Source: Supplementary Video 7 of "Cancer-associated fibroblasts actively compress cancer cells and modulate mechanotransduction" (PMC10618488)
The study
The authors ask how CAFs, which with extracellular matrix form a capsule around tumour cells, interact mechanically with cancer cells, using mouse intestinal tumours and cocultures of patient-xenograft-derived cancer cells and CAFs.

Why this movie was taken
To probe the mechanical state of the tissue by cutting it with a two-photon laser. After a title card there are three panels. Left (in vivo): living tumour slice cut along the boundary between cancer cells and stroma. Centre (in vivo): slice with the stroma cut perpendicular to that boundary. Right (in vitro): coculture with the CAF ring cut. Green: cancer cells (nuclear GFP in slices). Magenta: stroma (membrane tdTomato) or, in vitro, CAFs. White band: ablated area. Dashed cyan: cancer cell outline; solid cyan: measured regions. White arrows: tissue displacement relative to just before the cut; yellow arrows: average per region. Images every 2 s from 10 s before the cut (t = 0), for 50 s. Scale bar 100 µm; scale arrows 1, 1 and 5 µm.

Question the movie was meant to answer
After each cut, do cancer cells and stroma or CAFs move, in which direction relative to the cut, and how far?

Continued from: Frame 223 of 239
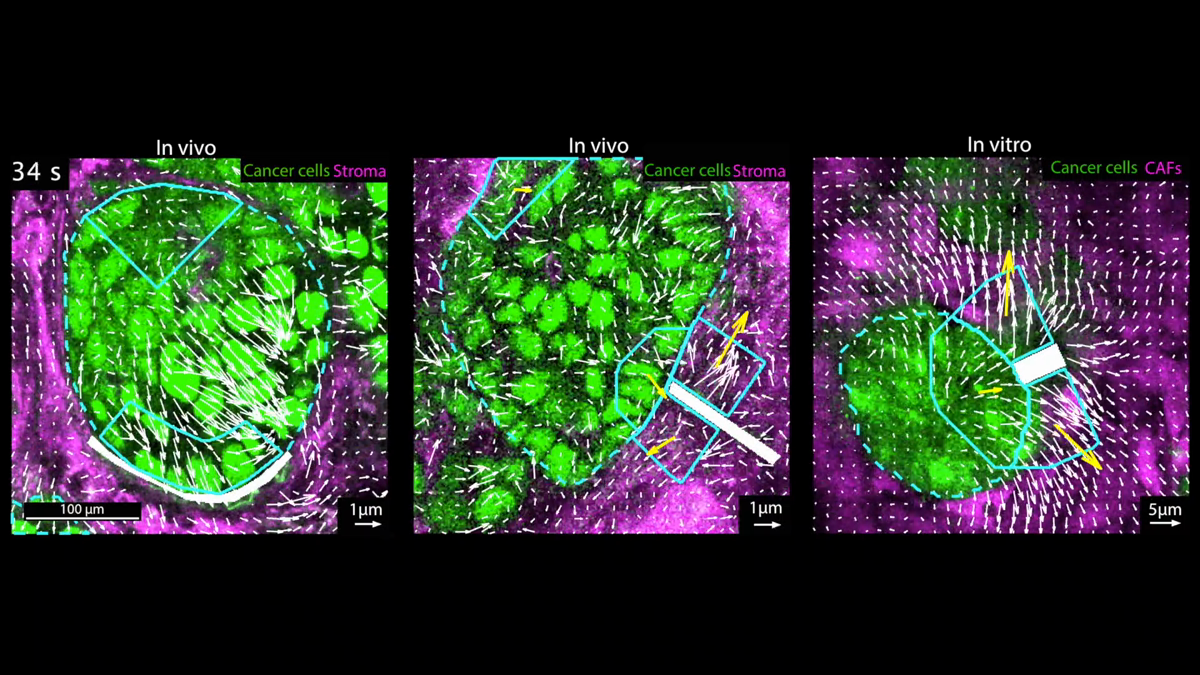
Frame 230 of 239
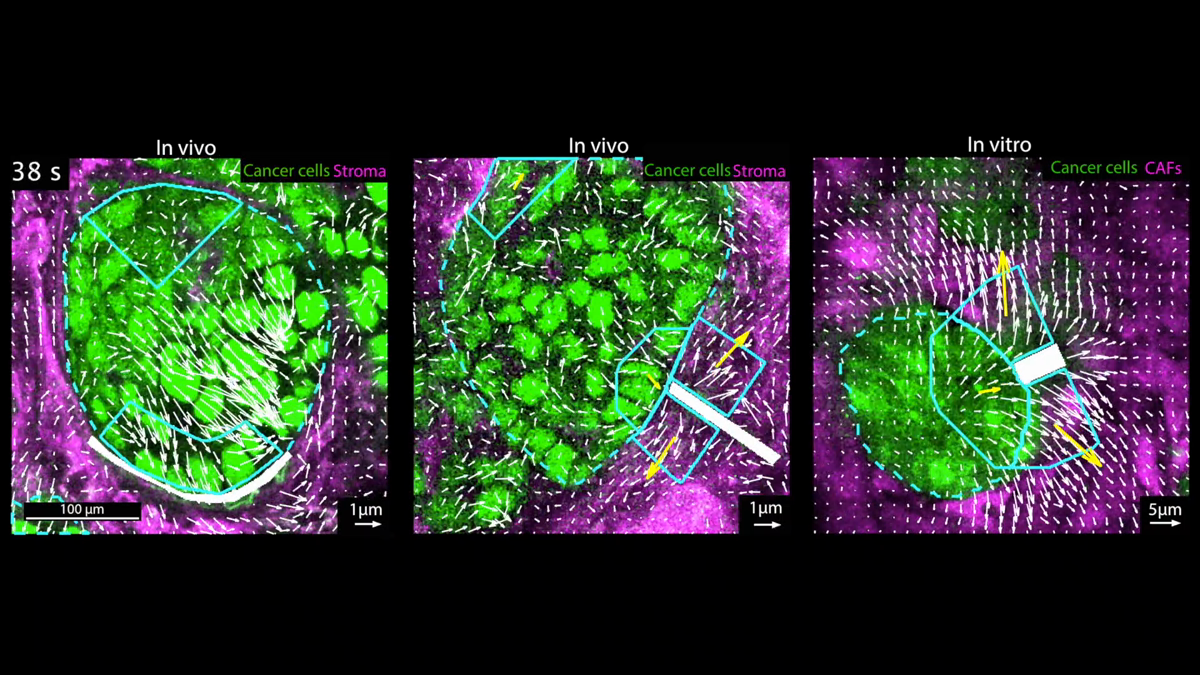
The stroma beside the perpendicular cut stays parted, and by 38 s its two flanks retract almost equally, at about 1.8 µm each and in nearly opposite directions. The stronger flank had reached about 2.7 µm at 36 s but tilted away from the tumour, while its partner read about 1.1 µm. The sizes swing too much from step to step for one equal pair to settle the matter: one flank has been the larger in most steps since 6 s, which could be real unevenness along the strand or a small error in the shared reference. Movement of both sides away from the cut is the secure result, as expected when a strand under tension along the tumour border is severed.

The adjacent cancer cells' average halves and turns more along the border at 36 s, then points toward the cut again at 0.7 µm. The distant region turns a different way at 38 s, so a uniform slice shift does not explain this, but each reading remains within the noise.

Behind the boundary cut, the deeper cancer cells hold at about 4 µm or more toward the opening and the marginal row at about 3 µm. In vitro, the CAF flanks hold at 10–11 µm, without rebound.

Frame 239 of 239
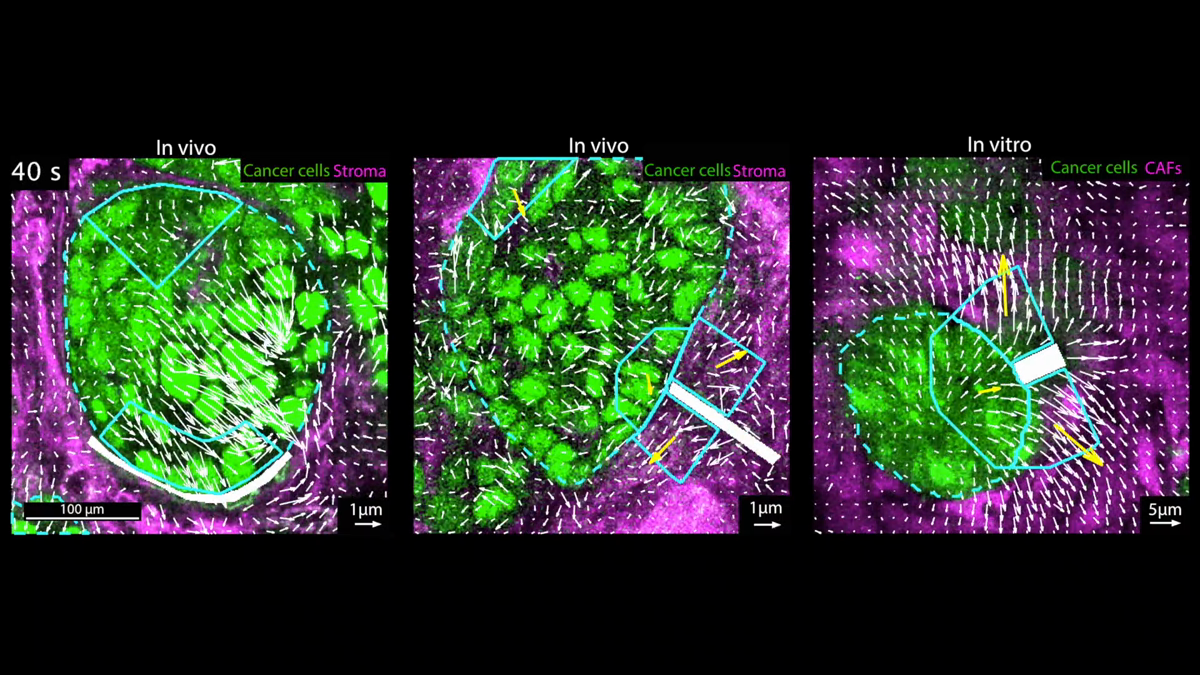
By the end of the recording the cut tissues have not re-closed. The severed CAF ring holds at about 10 µm per flank, with its cancer cells nearly 4 µm toward the gap. Behind the boundary cut, the deeper cancer cells end about 4–5 µm toward the opening and the marginal row about 2.5–3 µm, more than twice their shift at 10 s, so the nest kept expanding long after the stroma had recoiled. Beside the perpendicular cut, the flanks read about 1.3 µm each but still part. A similar joint drop at 26 s reversed, so this is probably tracking error, though no later time point can test it.

The distant cancer region swings round in 2 s to about 1 µm, as large as the adjacent region's 0.8 µm. The adjacent average has leaned toward the cut in nearly every step, by about 0.5 µm, but with noise of this size that is only a hint of decompression.

Together, the cuts support a capsule tensed along the border that compresses the nest. Fast, lasting recoil cannot tell active CAF contraction from passive stretch by tumour growth; inhibiting myosin before cutting would help separate them.

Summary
Cancer cells form nests enclosed by a capsule of CAFs and matrix, and the cuts test what stress this arrangement stores. Before ablation (−8 to −2 s) the tissues were near force balance, although noise in the perpendicular-cut slice reached about 1 µm. Within 2 s of cutting, the stroma beside the perpendicular cut parted along the tumour border by about 2 µm per flank, the CAF ring retracted by about 5 and 9 µm, and stroma outside the boundary cut moved outward by roughly 1 µm. Such speed indicates release of stored stress, not migration. The nest behind the boundary cut answered on a slower clock: its deeper cells moved toward the opening by about 2 µm at 10 s, 3 µm at 20 s and 4–5 µm by 40 s, decelerating, while the far pole moved little. The slower CAF flank crept to about 10–11 µm by 24 s, with neighbouring cancer cells about 3–4 µm toward the gap. Nothing clearly re-closed. Together this fits a tensed elastic capsule squeezing a more viscous nest; this movie alone does not separate active CAF contraction from passive stretch.

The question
The movie answers most of it. Stroma and CAFs clearly move away from cuts made across them: mostly 1–2.5 µm per flank in the slice and 9–11 µm in vitro (frames 121, 168, 205, 239). Cancer cells beside the cut CAF ring move about 2–4 µm toward the gap. Behind the boundary cut, cancer cells move obliquely toward the opening, ending about 2.5–3 µm away in the marginal row and 4–5 µm in deeper cells (frames 150–239). No average is drawn there, so these sizes come from following nuclei and are less certain late, where arrows crowd the image. Cancer cells beside the perpendicular cut lean toward it by about 0.5 µm, too little to separate securely from noise. There is one example per condition, without an uncut control.

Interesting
First, stroma outside the boundary cut recoiled within 2 s, but the nest kept moving for the full 40 s. The capsule may be elastic and the nest viscous, or fluid may have to redistribute before cells can expand. Deep cells also moved more than the marginal row, toward one cut end. The trend is clear, though out-of-plane motion could contribute; longer recordings in three dimensions, with cuts at different positions, would test it.

Second, stroma beside the perpendicular cut retracted while adjacent cancer cells barely responded. This is not general: in the study's companion movie (Supplementary Video 8), an untreated tumour cut the same way shows cancer cells moving up to about 2 µm toward the cut. In that movie the flanks did not part under blebbistatin, and retracted less, at least on one side, with myosin IIA-deficient CAFs. This suggests that CAF contraction supplies part of the tension, though each condition is one tumour. Repeats with matched cuts would show how much the nest response varies.

Third, in vitro, cancer cells fanned outward, toward the gap and toward the retracting CAFs on either side. Adhesion may drag them, or local squeezing may ease. The pattern is moderately certain, its cause unknown. Blocking CAF–cancer cell adhesion should abolish drag but spare decompression.

